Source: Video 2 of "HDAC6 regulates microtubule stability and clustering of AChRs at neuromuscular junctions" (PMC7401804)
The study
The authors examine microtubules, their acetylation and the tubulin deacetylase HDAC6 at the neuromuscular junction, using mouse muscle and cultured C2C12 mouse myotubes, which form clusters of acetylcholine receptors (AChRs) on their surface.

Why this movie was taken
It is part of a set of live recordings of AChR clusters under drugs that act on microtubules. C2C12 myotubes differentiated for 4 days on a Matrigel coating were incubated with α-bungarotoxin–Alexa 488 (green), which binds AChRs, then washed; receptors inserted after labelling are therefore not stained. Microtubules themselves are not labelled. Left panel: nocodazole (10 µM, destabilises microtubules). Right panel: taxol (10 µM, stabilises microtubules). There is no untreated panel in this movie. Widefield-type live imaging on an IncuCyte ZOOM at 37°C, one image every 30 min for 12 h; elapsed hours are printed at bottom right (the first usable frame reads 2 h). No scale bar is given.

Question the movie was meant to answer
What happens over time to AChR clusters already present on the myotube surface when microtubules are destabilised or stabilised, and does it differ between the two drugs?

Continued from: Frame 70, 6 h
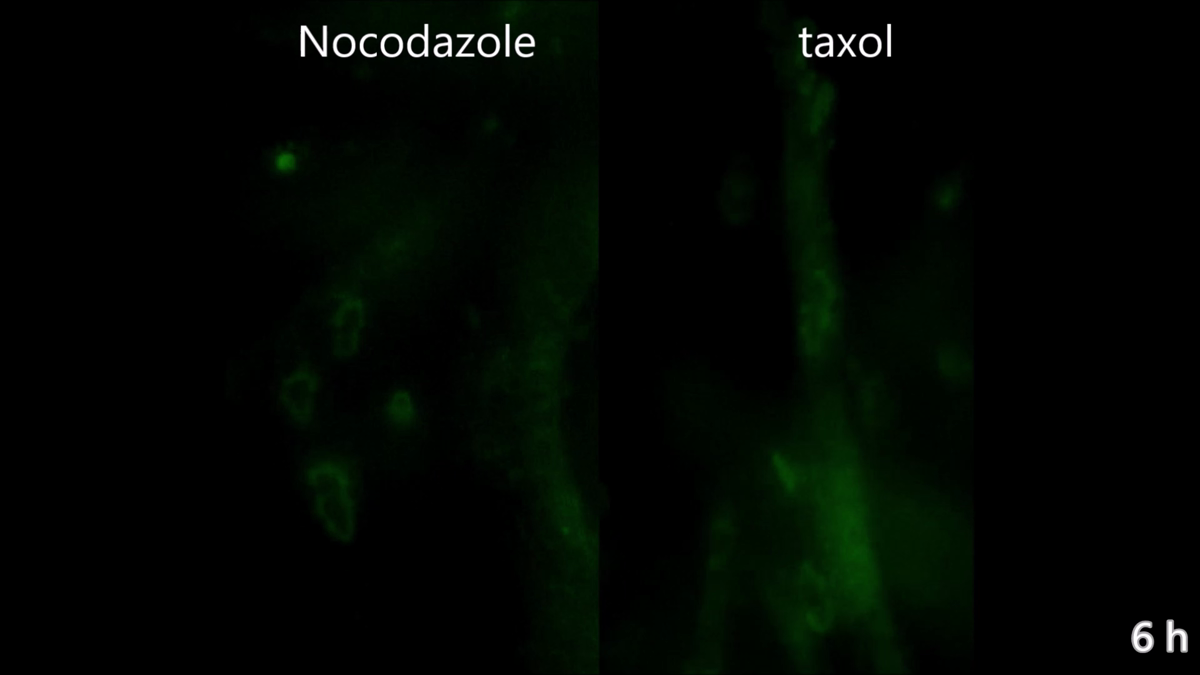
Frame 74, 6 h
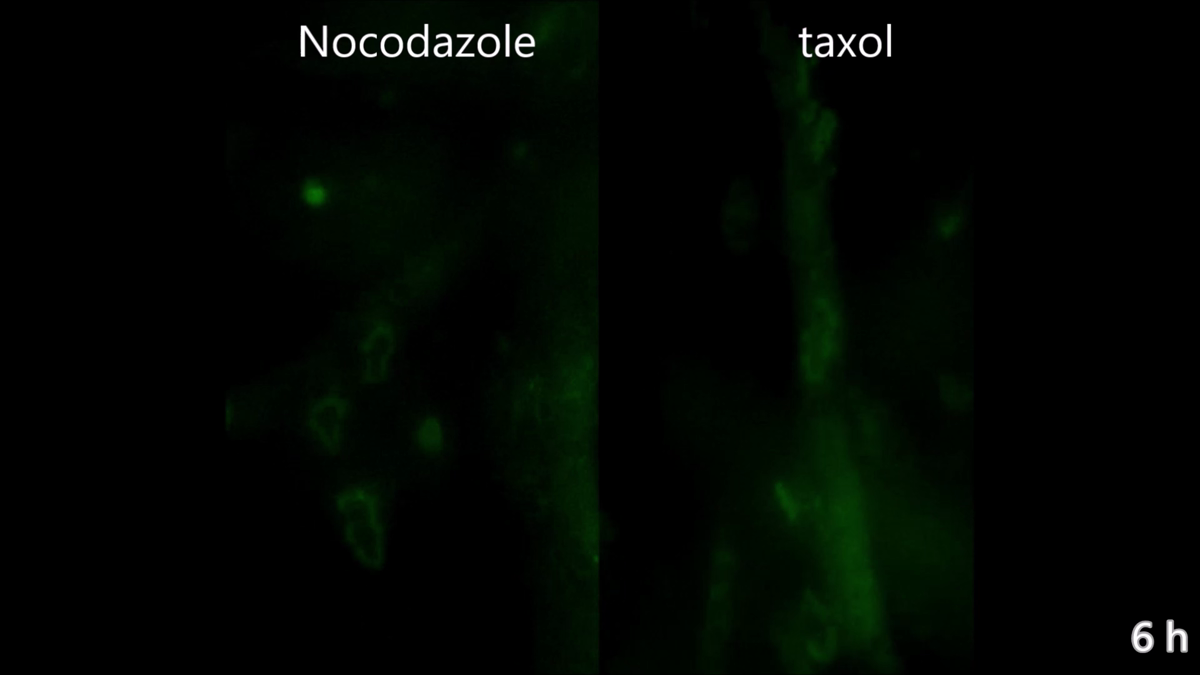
The myotubes still anchor their labelled receptors in the same clusters under both drugs, so the scaffold shows no progressive breakdown within the 6 h period. In nocodazole, the three rings keep their spacing and receptor-poor centres, with the two smaller rims slightly paler than in the previous frame, within the range that focus produces from step to step. The compact plaque becomes a more uniform oval without spreading, through slight receptor rearrangement or defocus.

The faint slim remnant of the split patch still moves with the rings and is dimmer than at 4 h. Its receptors are being lost without the piece travelling, which fits gradual internalisation or dispersal from a small, weakly scaffolded patch, or bleaching. The isolated bright body now nearly follows the field, so it may be more firmly attached than I inferred.

In taxol, the clusters keep their order. The lowest shows a zigzag upper part and a hooked lower end, but its contour has fluctuated before, so lasting fragmentation is not established.

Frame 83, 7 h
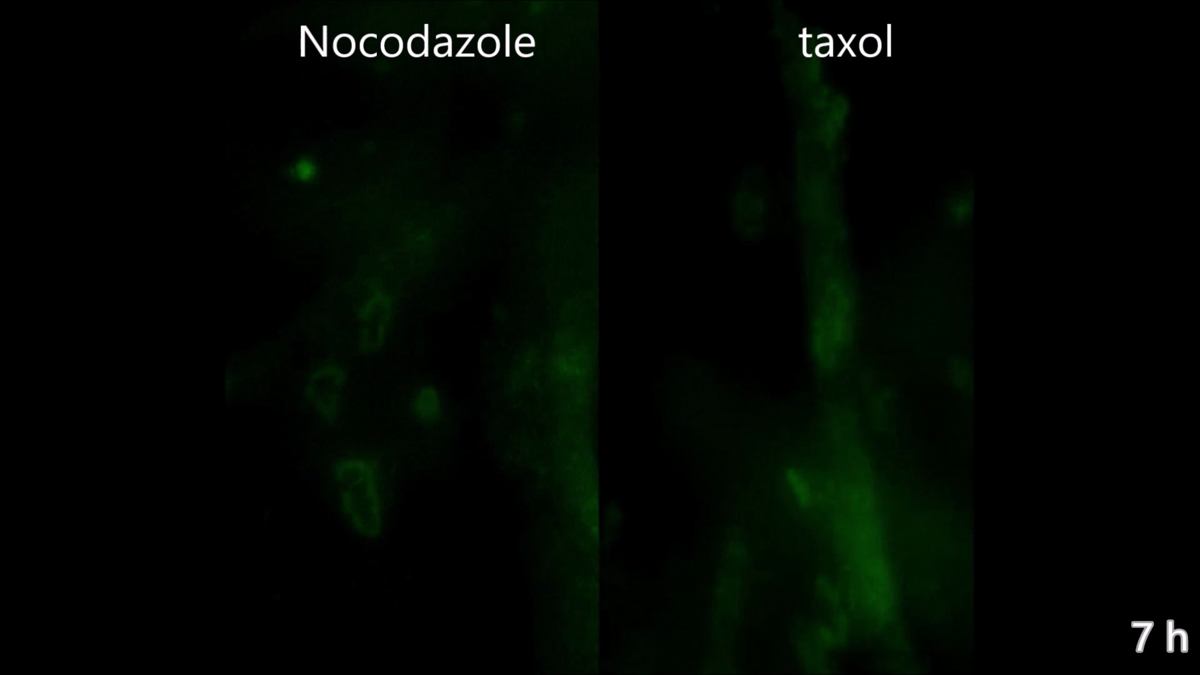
The myotubes keep their labelled receptors in the established clusters under both drugs into the 7 h period, so neither treatment has dismantled the anchoring scaffold. In nocodazole, the three rings and the compact plaque travel together and keep their receptor-poor centres. The largest ring still has its weak stretch of rim on the flank away from the plaque, now with a thin strand of receptors curling into the centre there. Such a strand could be actin-linked redrawing of the cluster edge; it does not close the ring. The faint slim patch near the rings also moves with them, so it is probably still held at the cortex.

In taxol, the clusters keep their order, but the middle loop's opening is less distinct and the top cluster's strands merge. Receptors could be spreading into sparse areas, or the myotube surface may have tilted as the cell narrowed. General defocus is less likely, because the bar-like cluster close by stays crisp.

The diffusely glowing nocodazole myotube gains a brighter local patch. This could be label accumulating inside the cell after endocytosis, or membrane moving into focus; the surface label alone cannot distinguish them. No drug difference is established.

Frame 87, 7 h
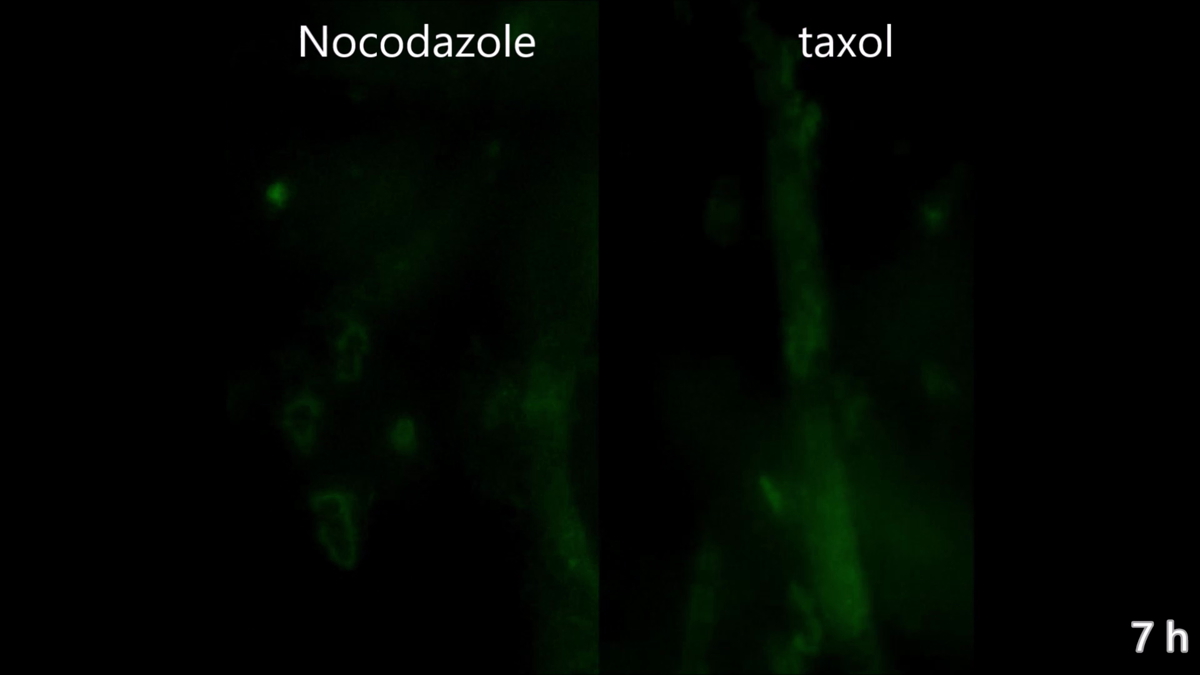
The myotubes still hold their labelled receptors in the same anchored clusters under both drugs, so later in the 7 h period the scaffold has not visibly failed. In nocodazole, the three rings and the compact plaque move as a group, keeping their spacing and receptor-poor centres. The largest ring is a loop with an open stretch on one flank, as it has been since about 3 h, and the ring farthest from it is paler. Cortical actin and rapsyn probably still confine this cohort despite disrupted microtubules.

In taxol, the top cluster again resolves into a beaded, folded edge and the lowest shows its zigzag and hook. The middle cluster is paler, especially at its upper end, although the bar-like cluster nearby keeps its contrast. That points to something local, either receptor loss or tilt of the surface, more than to defocus of the whole panel.

The bright patch on the diffusely glowing nocodazole myotube has dimmed as the cell moved with the field, weakening my suggestion of internalised label accumulating there. No drug difference is established.

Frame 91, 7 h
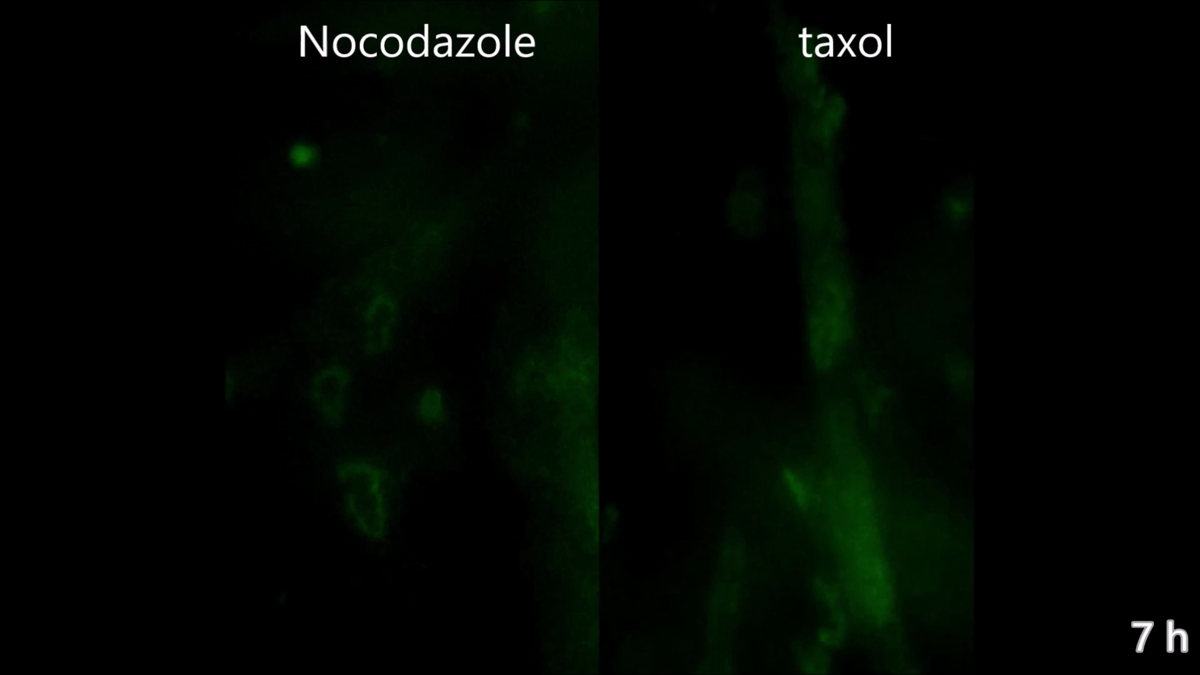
The myotubes still hold their labelled receptors in the same clusters under both drugs, so the anchoring scaffold survives another interval late in the 7 h period. In nocodazole, the three rings and the compact plaque are carried along together, with spacing and receptor-poor centres preserved. The largest ring has a wavier, more beaded inner edge on the side toward the plaque, and its open stretch on the other flank persists. Receptors may be regrouping along the rim as cortical actin shifts; the cluster keeps its overall shape, so I would not call it breakup.

In taxol, the clusters keep their order along the myotube, and the middle one shows a trace of looped detail at its upper end but stays as pale as before. Local receptor loss and surface tilt both remain possible there.

The diffusely glowing nocodazole myotube looks broader and more mottled, with a less distinct edge. It could be relaxing or spreading, but defocus and partial movement out of view could explain this, and it gives no support for sustained contraction. No drug difference is established.

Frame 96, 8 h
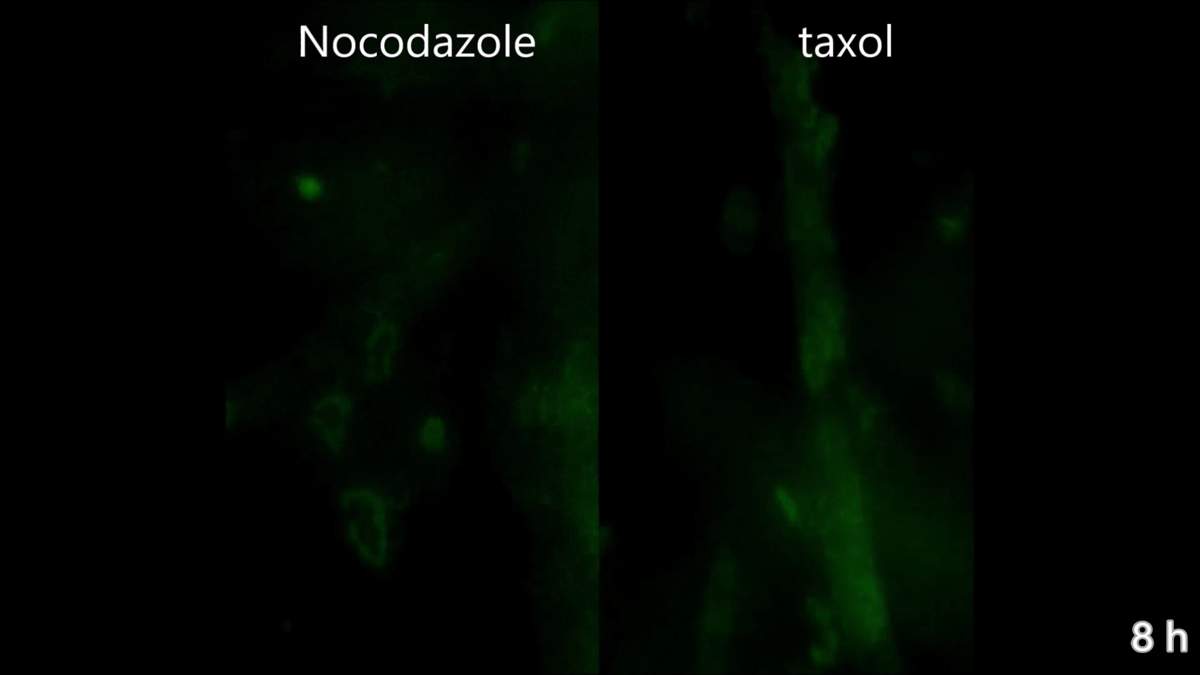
The myotubes still hold their labelled receptors in the same clusters as the clock reaches 8 h, so the cortical scaffold has not come apart under either drug. In nocodazole, the three rings and the compact plaque are carried along together, keeping their spacing and receptor-poor centres. The largest ring has a smoother inner edge again, so its recent beading was probably reversible, while its open stretch remains. A thin strand of label now extends outward from its shoulder nearest the plaque. Receptors may be leaving the rim along a membrane fold or protrusion, or sparsely labelled membrane of an adjoining cell may have reached the ring. The two smaller rings are pale but remain recognisable. Slow turnover of the labelled cohort would fit this, as would bleaching or defocus.

In taxol, the clusters keep their order. The lowest exchanges its zigzag and hook for a more beaded, perforated outline, which could be local actin-linked remodelling or a change in tilt, with no clear spread of receptors beyond it.

The mottled area of the diffusely glowing nocodazole myotube mostly follows the field, giving no further sign of relaxation or contraction. No drug difference is established.

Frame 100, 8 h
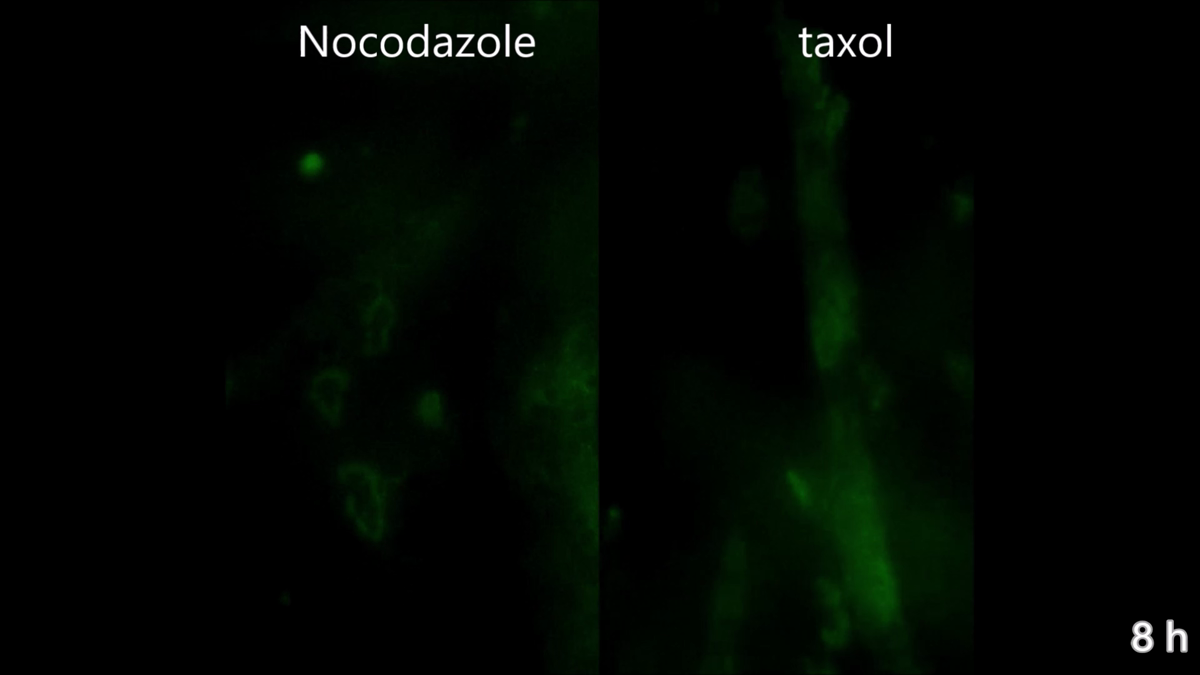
The myotubes still hold their labelled receptors in the established clusters under both drugs, so the scaffold persists for another interval within the 8 h period. In nocodazole, the three rings and the compact plaque are carried along together, keeping their spacing and receptor-poor centres. The largest ring is slightly more beaded, within its earlier range of variation. The strand at its shoulder persists, and weak label now lies along that flank too, so it is not a one-frame artefact, though its membrane of origin is unknown. The isolated bright body now moves with the rings, further weakening the earlier idea that it is only loosely attached.

The diffusely glowing nocodazole myotube shows a finer, net-like texture in its brightest region. This could be sparse surface receptors or label in internal compartments coming into focus, so I would not infer new clustering or endocytosis.

In taxol, the clusters keep their order. The lowest one looks slimmer and more hooked, and the middle one remains pale. Local cortical rearrangement, turnover or tilt could each contribute. No drug difference is established.

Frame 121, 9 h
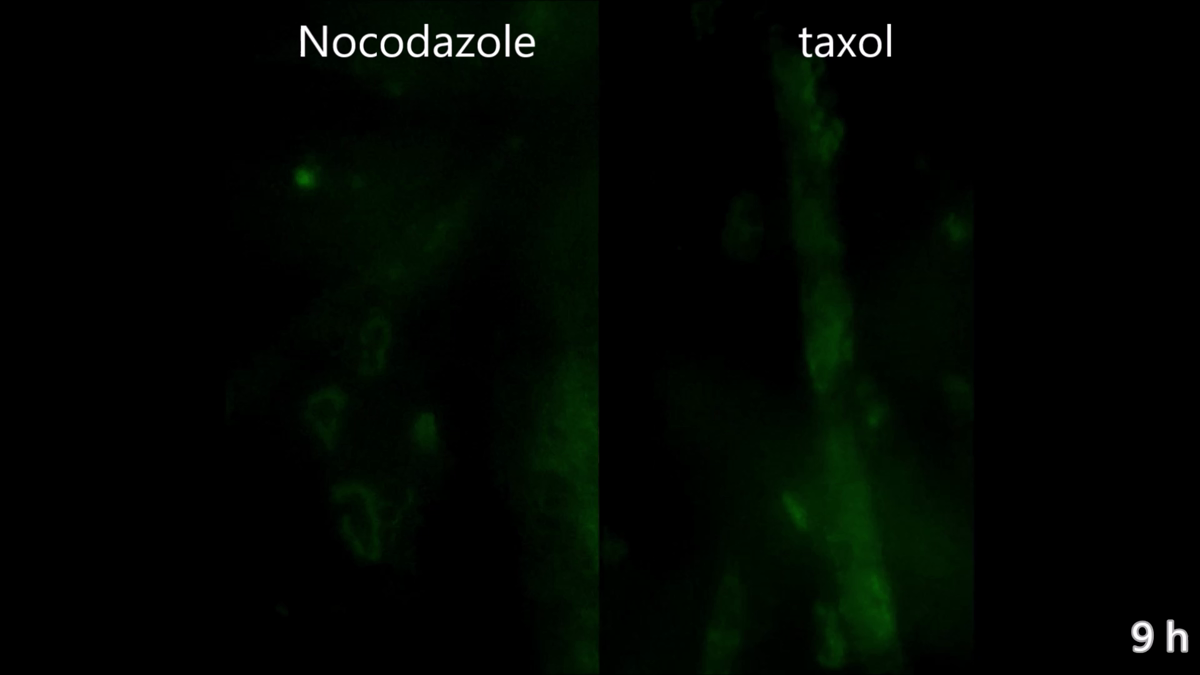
The myotubes still anchor their labelled receptors in the established clusters under both drugs as the clock reaches 9 h, but around the largest nocodazole ring the label is spreading. The single strand at its shoulder has become a branched, lacy mesh along the flank toward the glowing myotube, and the rim on that flank is weaker than at 8 h. Receptors could be leaving the rim into nearby membrane, or the thinly labelled edge of another cell could be growing past it. The other rings and the compact plaque keep their spacing, with receptor-poor centres in the rings. A vehicle-treated recording from the same study also develops a fine labelled mesh beside clusters by these hours, so nocodazole is not needed for it.

In taxol, the middle cluster has become a blotch in which the former loop is barely distinguishable. Local receptor loss or redistribution would fit, as would tilt of the surface. The short bar-like cluster persists with undiminished contrast, so the panel as a whole is not out of focus.

The diffusely glowing nocodazole myotube has lost its net-like texture, making defocus likelier than new clustering. No drug difference is established.

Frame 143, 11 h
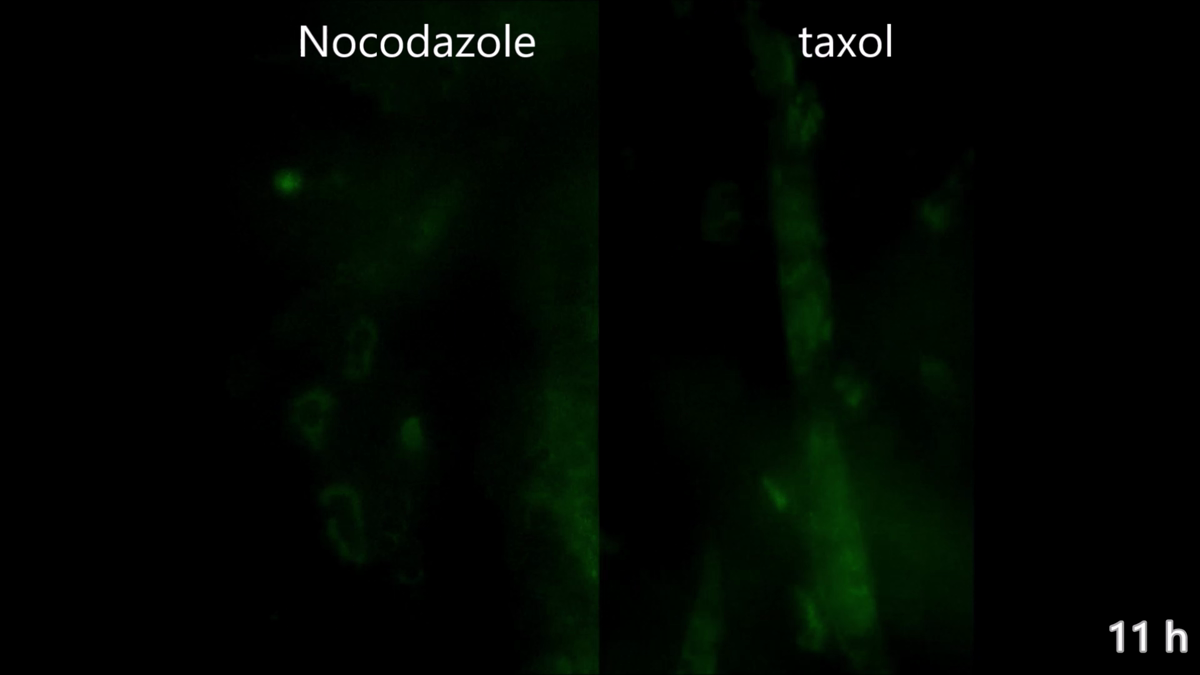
The myotubes still anchor their labelled receptors in the established clusters from 9 to 11 h, but the largest nocodazole ring changes further. The lacy mesh beside it has moved outward and now reaches beyond the end of the ring, with a clear zone between mesh and rim, and the rim facing the mesh has thinned. Receptors shed from that flank may be carried away in the mesh, or a neighbouring cell's thin, labelled edge may be spreading; the matching place and time suggest a link but do not prove one. The other rings and the plaque keep their spacing.

In taxol, the middle cluster remains a bright blotch with a separate band near it rather than its former loop, so its earlier outline has not returned. The top cluster's beaded, perforated structure is clearer, and the bar-like cluster persists, so loss of pattern is local. The waist between the upper myotube segment and the lower shaft is more marked.

Rapsyn and cortical actin probably maintain most of these patterns without normal microtubule dynamics, while slow turnover or bleaching may dim the cohort. Without an untreated field in this movie, subtle drug effects on turnover cannot be judged.

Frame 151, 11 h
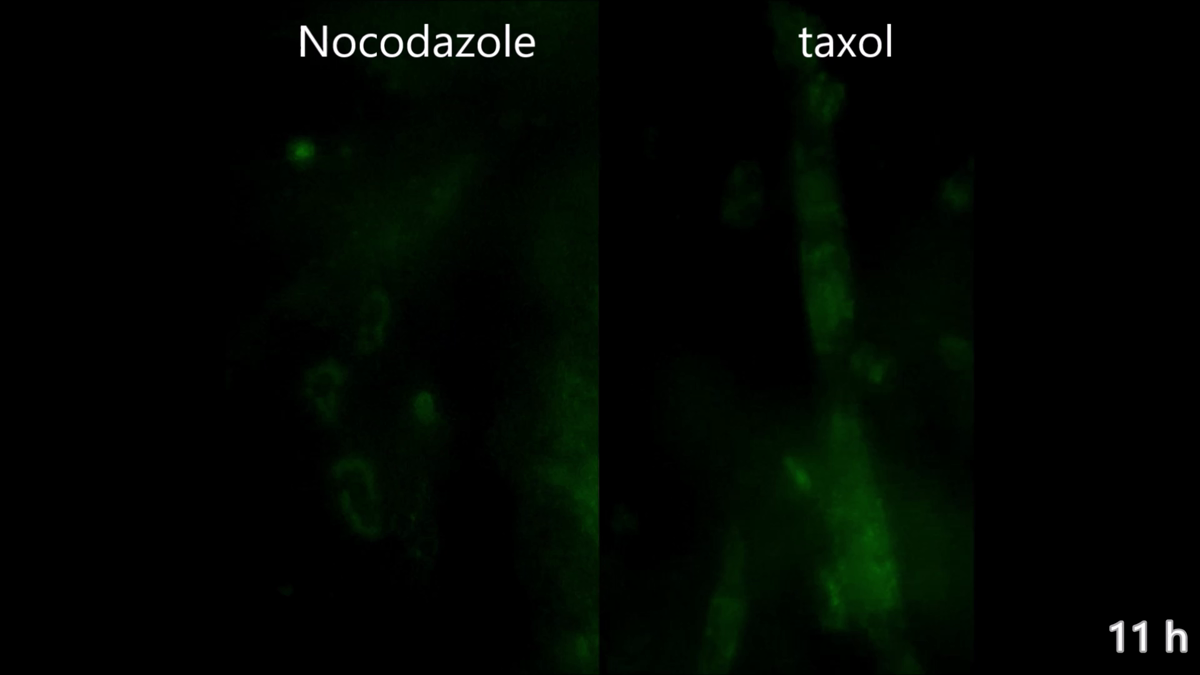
The myotubes still hold their labelled receptors in the same clusters late in the 11 h period, so the anchoring scaffold remains largely intact under both drugs. In nocodazole, the three rings and the compact plaque are carried along together and keep their receptor-poor centres. The largest ring is now a hook: its rim stays clear on the upper arc and lower end but is weak on the flank facing the lacy mesh, which remains spread outward and past the end of the ring. That uneven loss suggests the scaffold gives way locally rather than all round. The plaque looks slightly smaller but no dimmer, which fits compaction or focus better than receptor loss.

In taxol, the top cluster keeps its parallel strands, the middle one stays a blotch without its former loop, and the lowest becomes more beaded. The adjoining stretch of myotube grows brighter and more granular. Labelled receptors may be accumulating in endosomes there, but sharper focus is at least as likely: the nearby beads sharpen too, and some grain was already present.

This persistence suggests that existing clusters depend little on normal microtubule dynamics over hours; it does not test the delivery of new receptors. No drug difference is established.

